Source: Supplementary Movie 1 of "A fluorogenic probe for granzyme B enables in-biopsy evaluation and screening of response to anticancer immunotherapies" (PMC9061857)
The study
The authors design fluorogenic peptide probes for granzyme B, a serine protease that is stored inactive in CD8+ T cells and becomes active inside target cells after antigen recognition. They test one probe, H5, in co-cultures of T cells and cancer cells, among other settings.

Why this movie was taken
To follow H5 in live cells with an antigen-specific method of T cell activation. Mouse OT-I CD8+ T cells, whose receptor recognises the OVA peptide SIINFEKL, are co-cultured with SIINFEKL-pulsed EL4 cancer cells (OVA-EL4). Red: Cell Tracker Orange, loaded into the T cells. Green: H5 (10 µM), a quenched peptide designed to fluoresce when cut by active granzyme B. Blue: Sytox Blue (1 µM), a cell death marker. The cancer cells carry no tracker dye of their own. Widefield time-lapse, one merged colour panel, no brightfield. Scale bar 10 µm. The printed clock (h:min:s) runs from 0:00:00 to about 8:18:00.

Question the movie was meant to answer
How do the T cells and cancer cells behave together over time, and do the green and blue signals change, in which cells and when?

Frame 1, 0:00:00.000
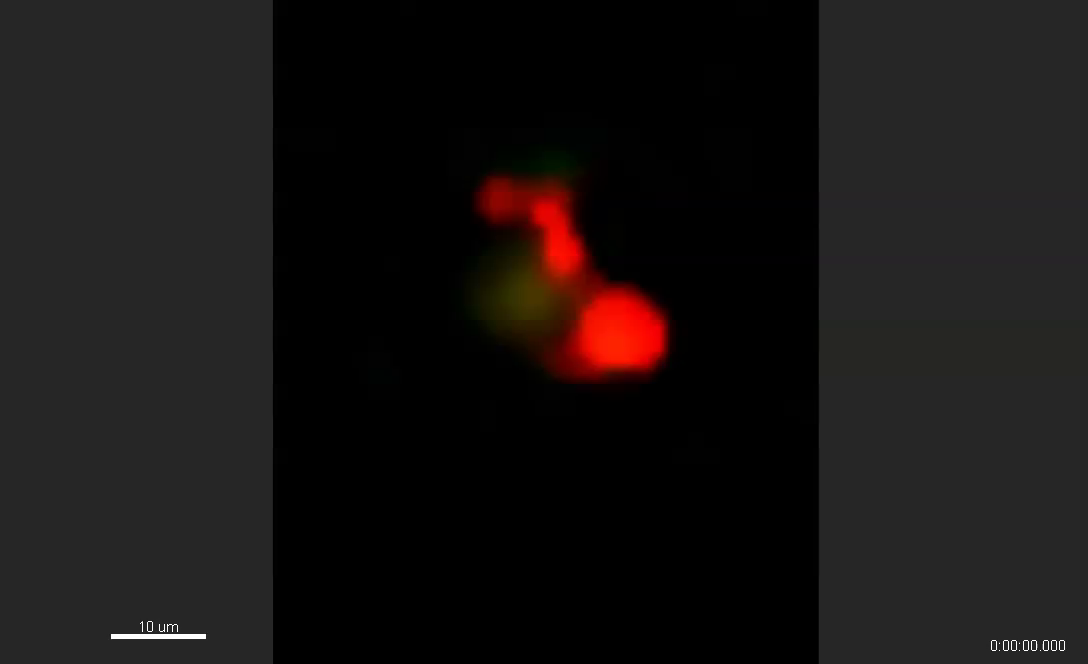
OT-I CD8+ T cells are already pressed against what is probably a single EL4 target, and killing has not visibly begun. In this system the OT-I receptor recognises SIINFEKL held on H-2Kb at the EL4 surface. From other work, recognition makes the T cell stop, form a synapse and turn its lytic granules toward the target. Perforin then lets granzyme B into the target cytosol, where it cleaves caspases and Bid after aspartate and drives apoptosis. H5 should brighten where active granzyme B cuts it, and Sytox Blue should bind DNA only once the plasma membrane fails, so together they can separate protease attack from the later loss of membrane integrity.

Cell Tracker marks one compact, rounded T cell about 9 µm across and, beside it, a bent, stretched profile with lobes, which could be one crawling T cell or two touching. They curve around a dim body about 10 µm wide, most likely the undyed EL4 cell. Its weak H5 signal, and a fainter patch by the elongated T cell, may be uncut probe, autofluorescence or early cleavage; one frame cannot tell. The tracker signal mixed into the dim body is probably widefield blur from its neighbours. No Sytox Blue is visible, so no cell here shows a ruptured membrane.

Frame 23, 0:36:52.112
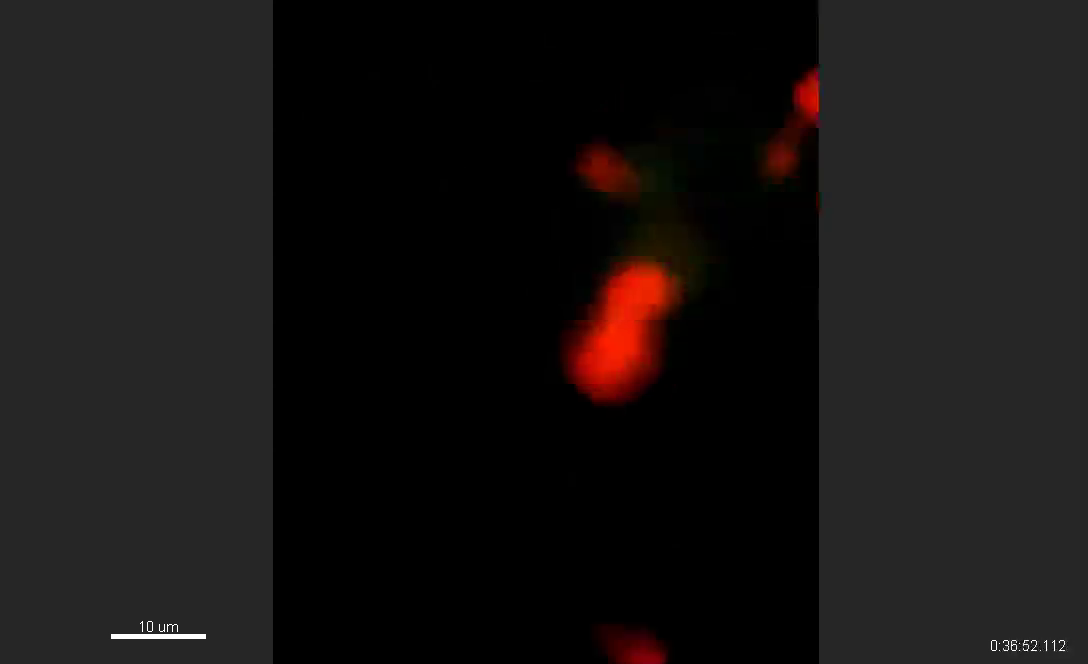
The T cells keep engaging the dim, probable EL4 cell, but this half hour shows no sustained granzyme B readout. The two larger Cell Tracker-positive bodies stay joined and shift around the undyed cell, one lying across it from about 7 to 18 min. This fits T cells crawling over a target to scan peptide–H-2Kb, though loosely attached cells could also roll together.

The bent profile seen at the start has separated into a larger body against the target and a small one, now detached, so it was probably two T cells, or one cell and a fragment.

The target's H5 nearly doubles within the first two minutes, before the T cell lies across it, stays up to about 20 min and is back below its starting level by 25 min. Cleaved probe held in a cell should build up, so a focus change, helped by stacked signal once the T cell overlaps, explains this better than a lytic hit. No Sytox Blue appears in this cluster, so these membranes seem intact.

Other T cells move in and out at the field edge. One rounded body there, from about 8 to 20 min, carries both tracker and H5 signal without touching this target, so H5 signal is not restricted to the contact.

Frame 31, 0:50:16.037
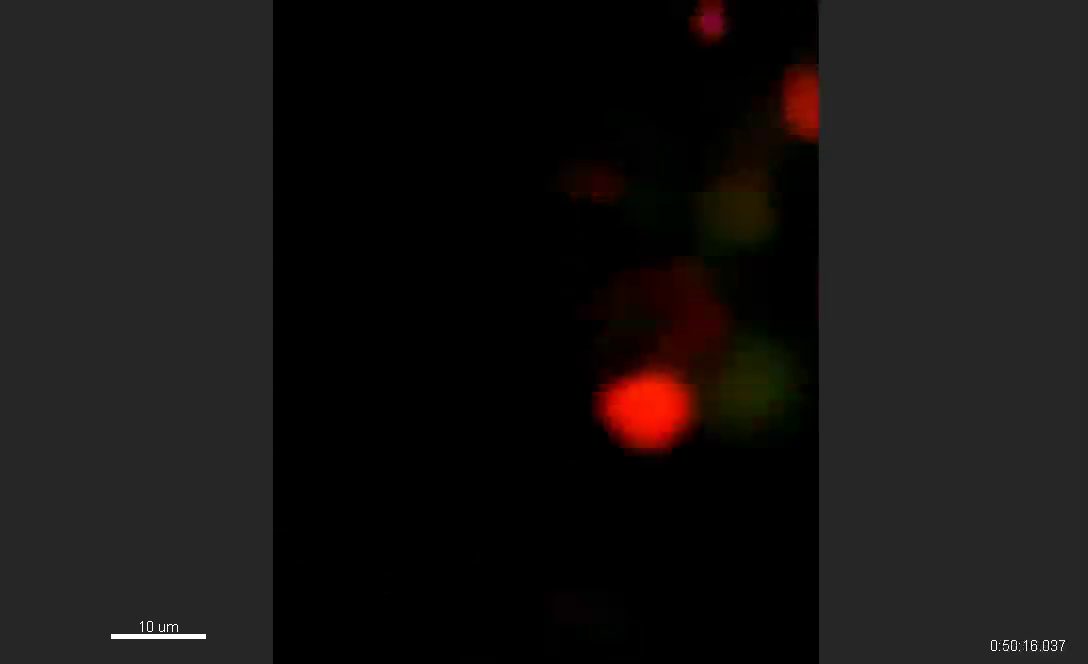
The T cell contact tightens and then breaks up, and the probable EL4 target still shows no lasting sign of a granzyme B hit. From about 38 to 45 min one T cell stays pressed against the undyed cell while its partner hangs on behind, a stable contact that fits antigen-driven arrest. H5 brightens across the target's whole body, peaks near 40 min, stays raised to 43 min, then falls. Early cleavage in the cytosol is possible, but tracker signal over the target rises and falls with H5, so cells tilting or shifting in focus could explain it.

By 48 min the pair has come apart. One rounded T cell remains bright, beside a weakly H5-positive cell that may be the same target, now rearranged around it. A broad, faint tracker-positive profile nearby is either the former partner out of focus or a newcomer.

A tracker-positive body about 3 µm wide enters already Sytox Blue-positive, probably a dead T cell fragment. The cluster itself stays Sytox-negative.

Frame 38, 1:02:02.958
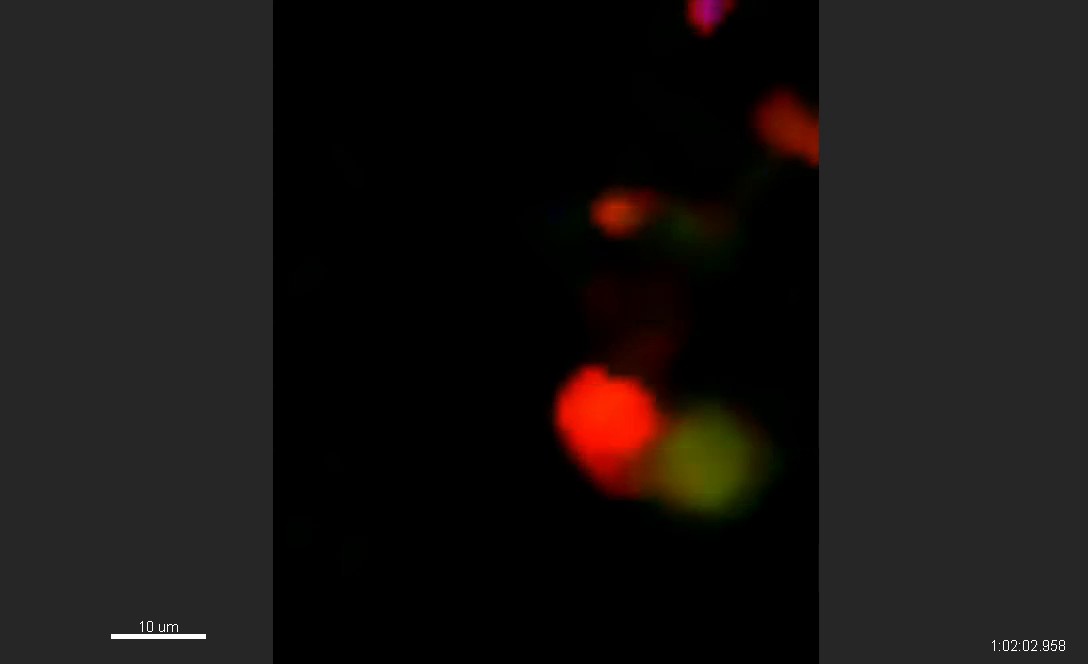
The T cell re-forms a close contact with the weakly H5-positive, probable EL4 cell, which now gives the best candidate so far for a granzyme B hit. H5 rises across its whole rounded body by about 53 min and stays high until about 1:00, longer than the earlier flashes. Granzyme B released into the cytosol would cut probe throughout the cell, which fits this diffuse signal. By 1:02, however, H5 has dimmed as the pair shifts together, so focus still contributes and delivery is unproven.

From about 57 min a dimmer Cell Tracker-positive lobe shows beneath the bright T cell, reaching toward the target. It could be a spreading contact or a second T cell underneath. Tracker signal over the target also grows, probably from overlap or blur, though transferred T cell membrane is possible.

The target stays round and Sytox-negative, so any protease attack has not yet ruptured its membrane. The Sytox-positive fragment remains apart.

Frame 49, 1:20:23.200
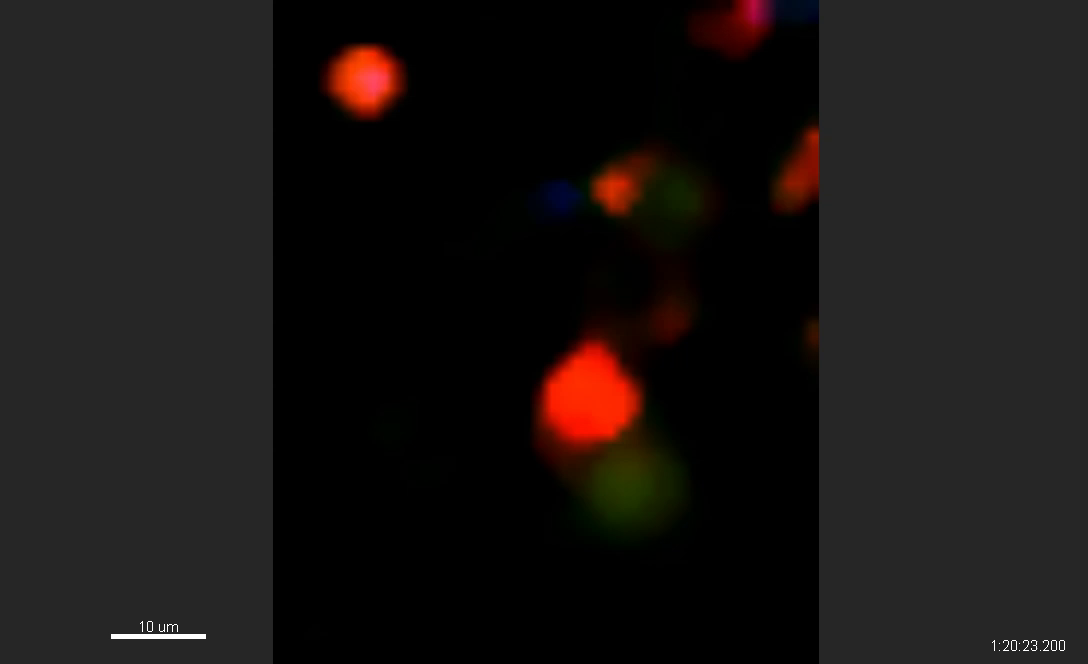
The T cell holds its contact with the probable EL4 cell for another 18 minutes, but the target's H5 signal fades instead of building. This weakens the case for a granzyme B hit near 53–60 min. Tracker signal over the target falls too, so changing overlap or focus probably explains much of both, and stable transfer of T cell membrane looks less likely. Bleaching or loss of cleaved probe remains possible. The target stays round and Sytox-negative as it swings around the T cell, which ends with a blunt point facing away from it, perhaps a protrusion toward the dim tracker-positive profile nearby.

In the second cluster, a weakly H5-positive body lies against a small tracker-positive one, possibly another contact. Beside them, a Sytox-positive spot about 4 µm wide slowly brightens from about 1:08. It has no tracker signal, so it may be debris from an undyed cell, or a dying cell coming into focus.

A rounded T cell enters by 1:10 and shows a Sytox-tinged centre at 1:20, suggesting membrane failure or overlapping debris.

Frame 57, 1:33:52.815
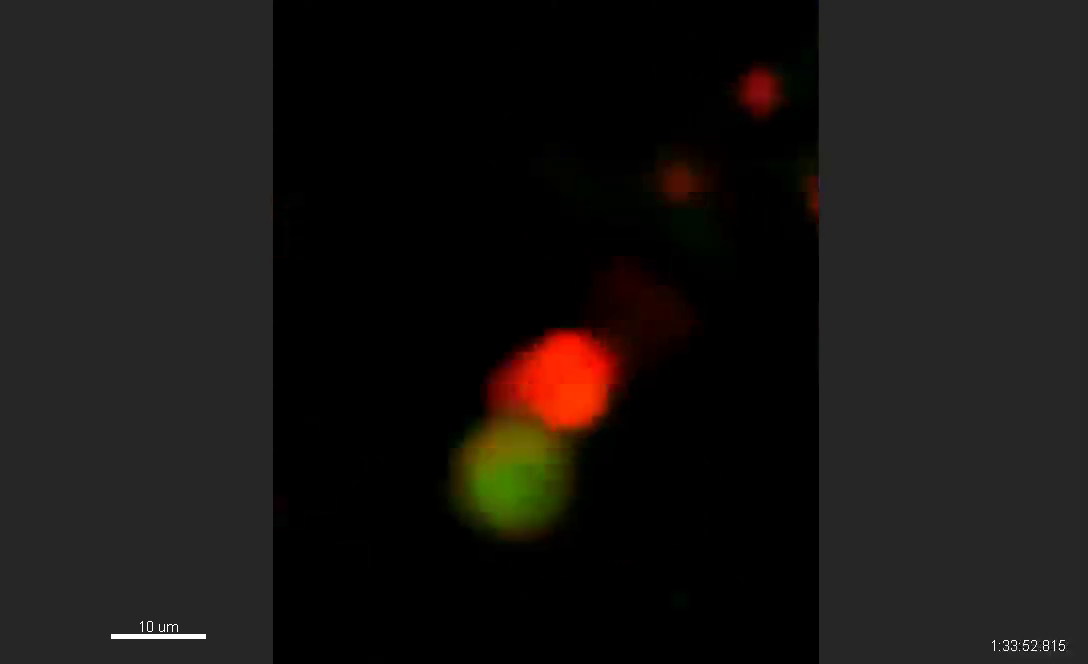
The probable EL4 cell gives a second strong candidate for a granzyme B hit, while the T cell stays attached. H5 nearly doubles throughout its body within about two minutes, between 1:23 and 1:25, and then climbs slowly to 1:33, reaching about the level of the 0:55–1:00 episode. Perforin-dependent entry of granzyme B, then cleavage and retention of probe in the cytosol, would give a fast rise that holds. However, tracker signal in the same area rises by nearly half at the same step, and the target looks wider (about 11 to 13 µm), sharper-edged and tracker-tinged at its rim, so a move into focus contributes. It remains round and Sytox-negative, so any attack has not ruptured its membrane.

The dimmer tracker-positive lobe stays beside the T cell, possibly a second T cell, as the target swings beneath it.

The Sytox-centred T cell carries that signal as it drifts out by 1:28, making its own membrane failure likelier than chance overlap with debris. The second cluster fades in all signals, probably by leaving focus, so its contact cannot be judged.

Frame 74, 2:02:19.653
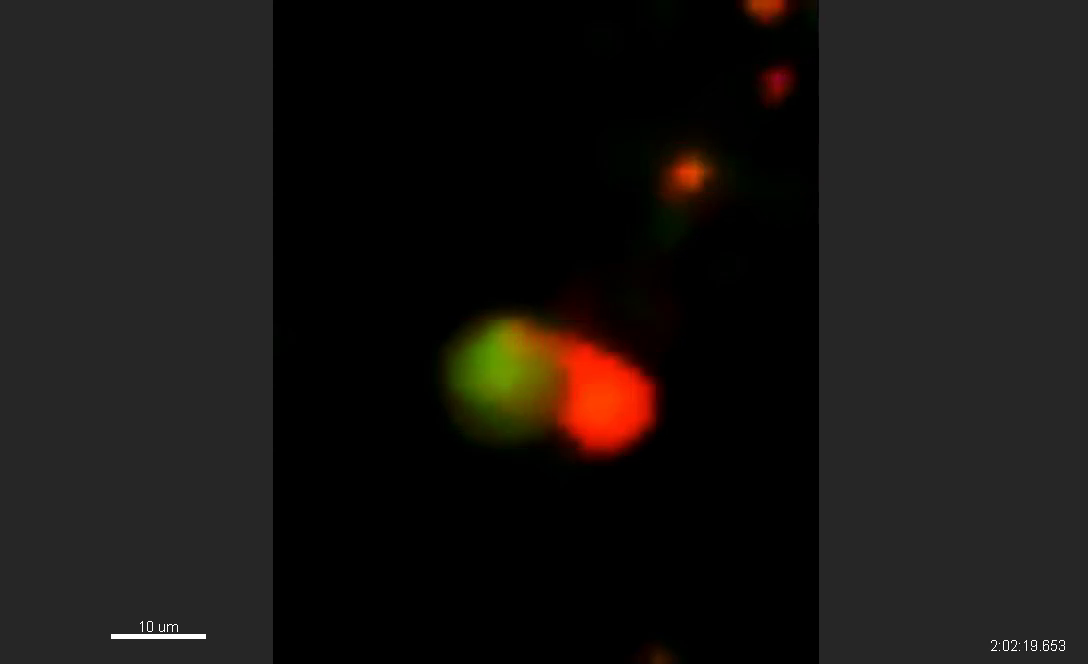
The T cell keeps its grip on the probable EL4 cell for another half hour, and the target's H5 signal now strengthens instead of fading as it did before. It climbs by about a quarter to 1:48, then levels off until 2:02. Continuing cleavage by granzyme B, with the product retained in the cytosol, would look like this. But tracker signal over the target rises by about half in the same minutes, and an undyed cell cannot make tracker, so overlap with the T cell or better focus probably accounts for much of the gain. By 2:02 H5 is stronger in one half of the target, perhaps because the cell tilted or its contents are unevenly spread.

The target stays about 13 µm wide, smooth and Sytox-negative, without visible blebbing or shrinkage, so any attack has not yet produced overt death. The pair pivots, and by 2:02 a tracker-positive extension reaches along the target's edge, probably a spreading contact or the second T cell.

The dim tracker-positive profile narrows into a strand toward the second cluster by 1:44, then fades, perhaps a crawling T cell leaving focus. The small tracker-positive body beyond it is Sytox-tinged, probably a dead T cell fragment.

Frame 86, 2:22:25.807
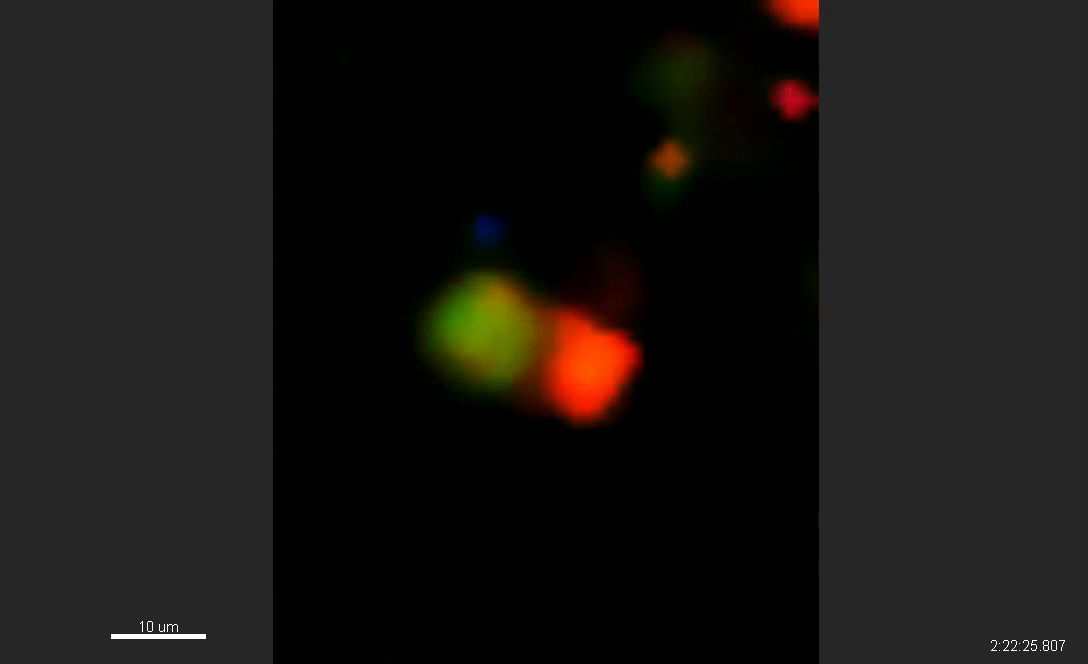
The T cell stays on the probable EL4 cell for another 20 minutes, and the target's H5 signal still holds. H5 has now been raised for about an hour, with the last half hour at a steady level, which fits cleaved probe retained after a granzyme B hit better than the brief early flashes did. Without a further lasting rise, continuing cleavage is not shown. Small tracker-tinged patches shift within the target, which could be T cell material on its surface or overlap.

The target remains round, about 12–13 µm wide and Sytox-negative, so its membrane still holds. By 2:19 the T cell loses its round outline and becomes angular, with a dimmer tracker-positive zone bridging it to the target. This suggests cortical actin remodelling at a maintained contact, or a second T cell between them.

A Sytox-positive spot about 3 µm wide appears faintly just outside the target from 2:12 and is clearer at 2:22. It lacks tracker, so it is probably debris, not target death. Sytox-centred, tracker-positive bodies pass at the edges around 2:15–2:19, probably dead T cells.

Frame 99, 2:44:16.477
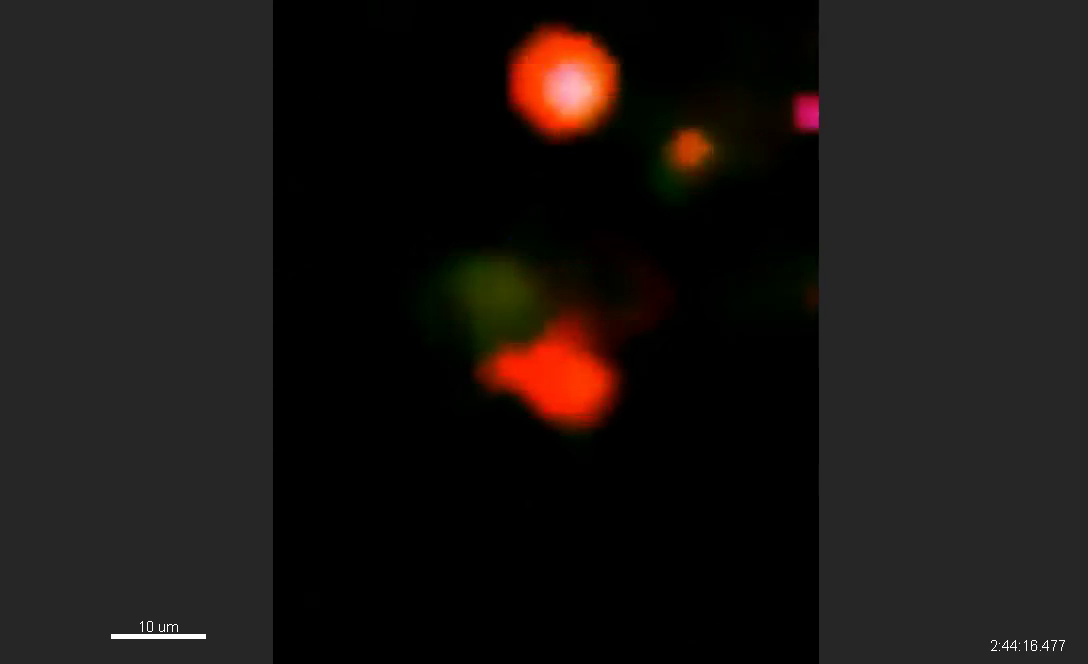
The T cell grips the probable EL4 cell more extensively, but the target's H5 plateau ends abruptly. From about 2:25 the T cell sends a tapered, tracker-positive lobe along the target's edge while a dimmer tracker-positive bridge persists. This fits actin-driven spreading at a maintained contact, or a second T cell within it.

The target's H5 fluctuates but stays high until 2:41, then drops sharply by 2:44, and its outline becomes blurred and smaller. Cleaved probe could have leaked out, but the target shows no Sytox Blue, and the nearby Sytox-positive spot vanishes at the same time. The target probably moved out of focus, so the drop neither confirms nor rules out a granzyme B hit.

A rounded T cell about 11 µm wide enters with a Sytox-positive core, probably its nucleus, so its membrane has failed. Its tracker remains, probably because the dye is bound to cell proteins. The core's pale tint may include H5 signal, from the cell's own granzyme B or from channel overlap.

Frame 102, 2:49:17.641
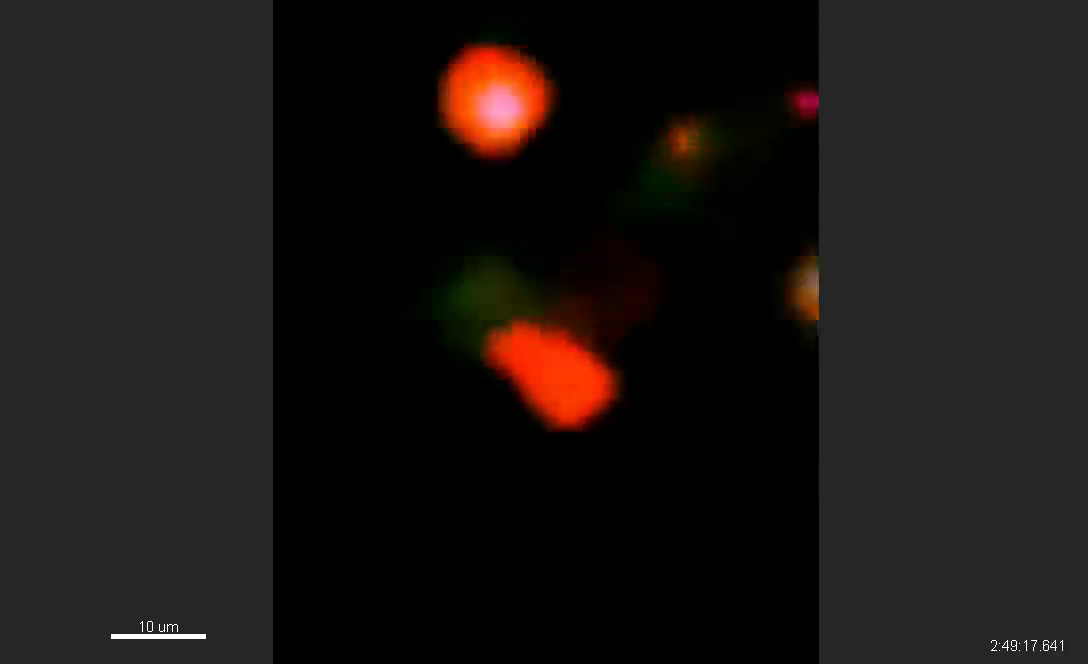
The T cell polarises while keeping its attachment to the probable EL4 cell. Its tapered lobe and rear merge into one elongated body about 15 µm long, with the narrower end against the target. This fits cortical actin and myosin reshaping a T cell held at a contact, though it could also be starting to crawl along the target.

The dim tracker-positive bridge now looks like part of a faint, rounded body about 10 µm wide beside the pair. It was therefore probably a second, out-of-focus T cell rather than an extension of the bright one.

The target's H5 nearly disappears by 2:47, then partly returns by 2:49. Leaked probe would not be expected to come back so quickly, so this strengthens the focus explanation. The target remains Sytox-negative, but in this blur a weak signal could be missed.

The Sytox-cored T cell drifts away still rounded and keeps its nuclear stain, as expected for a dead cell. A body with tracker, Sytox and probably H5 signal appears at the field edge, possibly another dying T cell.

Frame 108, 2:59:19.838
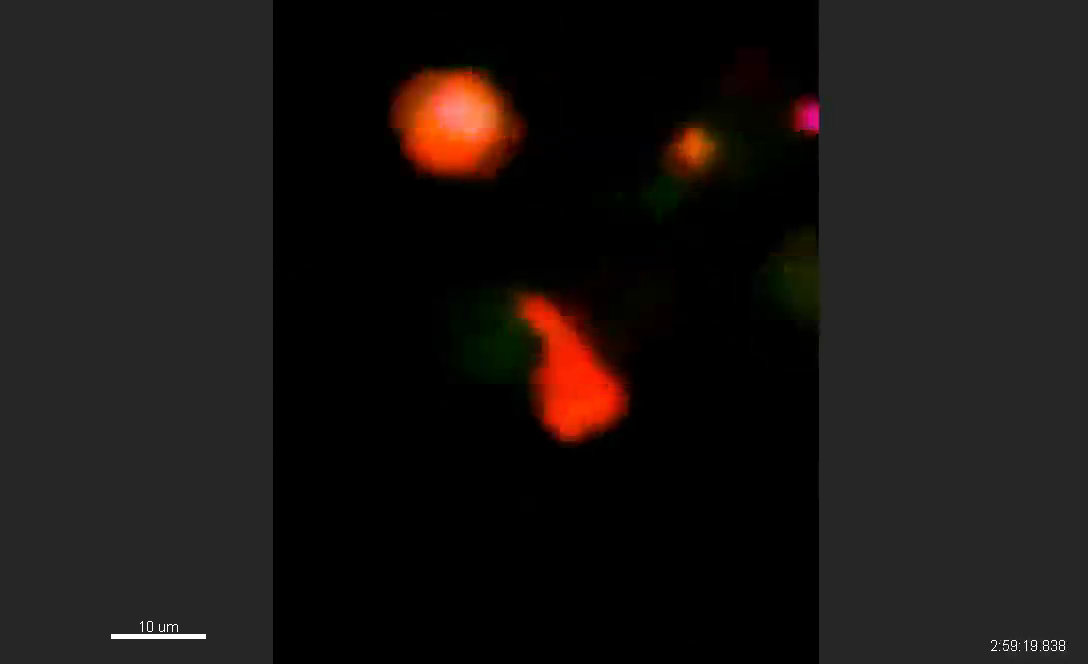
The T cell stretches without clearly travelling. Its blunt body holds nearly the same place while the end nearest the probable EL4 cell narrows by 2:56 into a process about 3 µm wide that then persists along the target's edge. Cortical actin and myosin probably drive this. The process could be an exploratory protrusion or a uropod, the narrow rear that can tether a crawling T cell, so the synapse may be loosening. With no net movement, front and rear cannot be assigned.

The target's H5 recovers strongly at 2:51 across a rounded body, then fades to near background by 2:56. This repeated rise and fall again points to focus, not new cleavage. The target shows no Sytox Blue, but it is too faint to judge its membrane. The dim second T cell also fades, probably out of focus.

The dead T cell keeps its tracker, but its outline becomes less regular and its Sytox core more diffuse from 2:57, through tilting or continuing breakdown. The mixed-signal body at the field edge shows Sytox and H5 at 2:56–2:57, then dims.

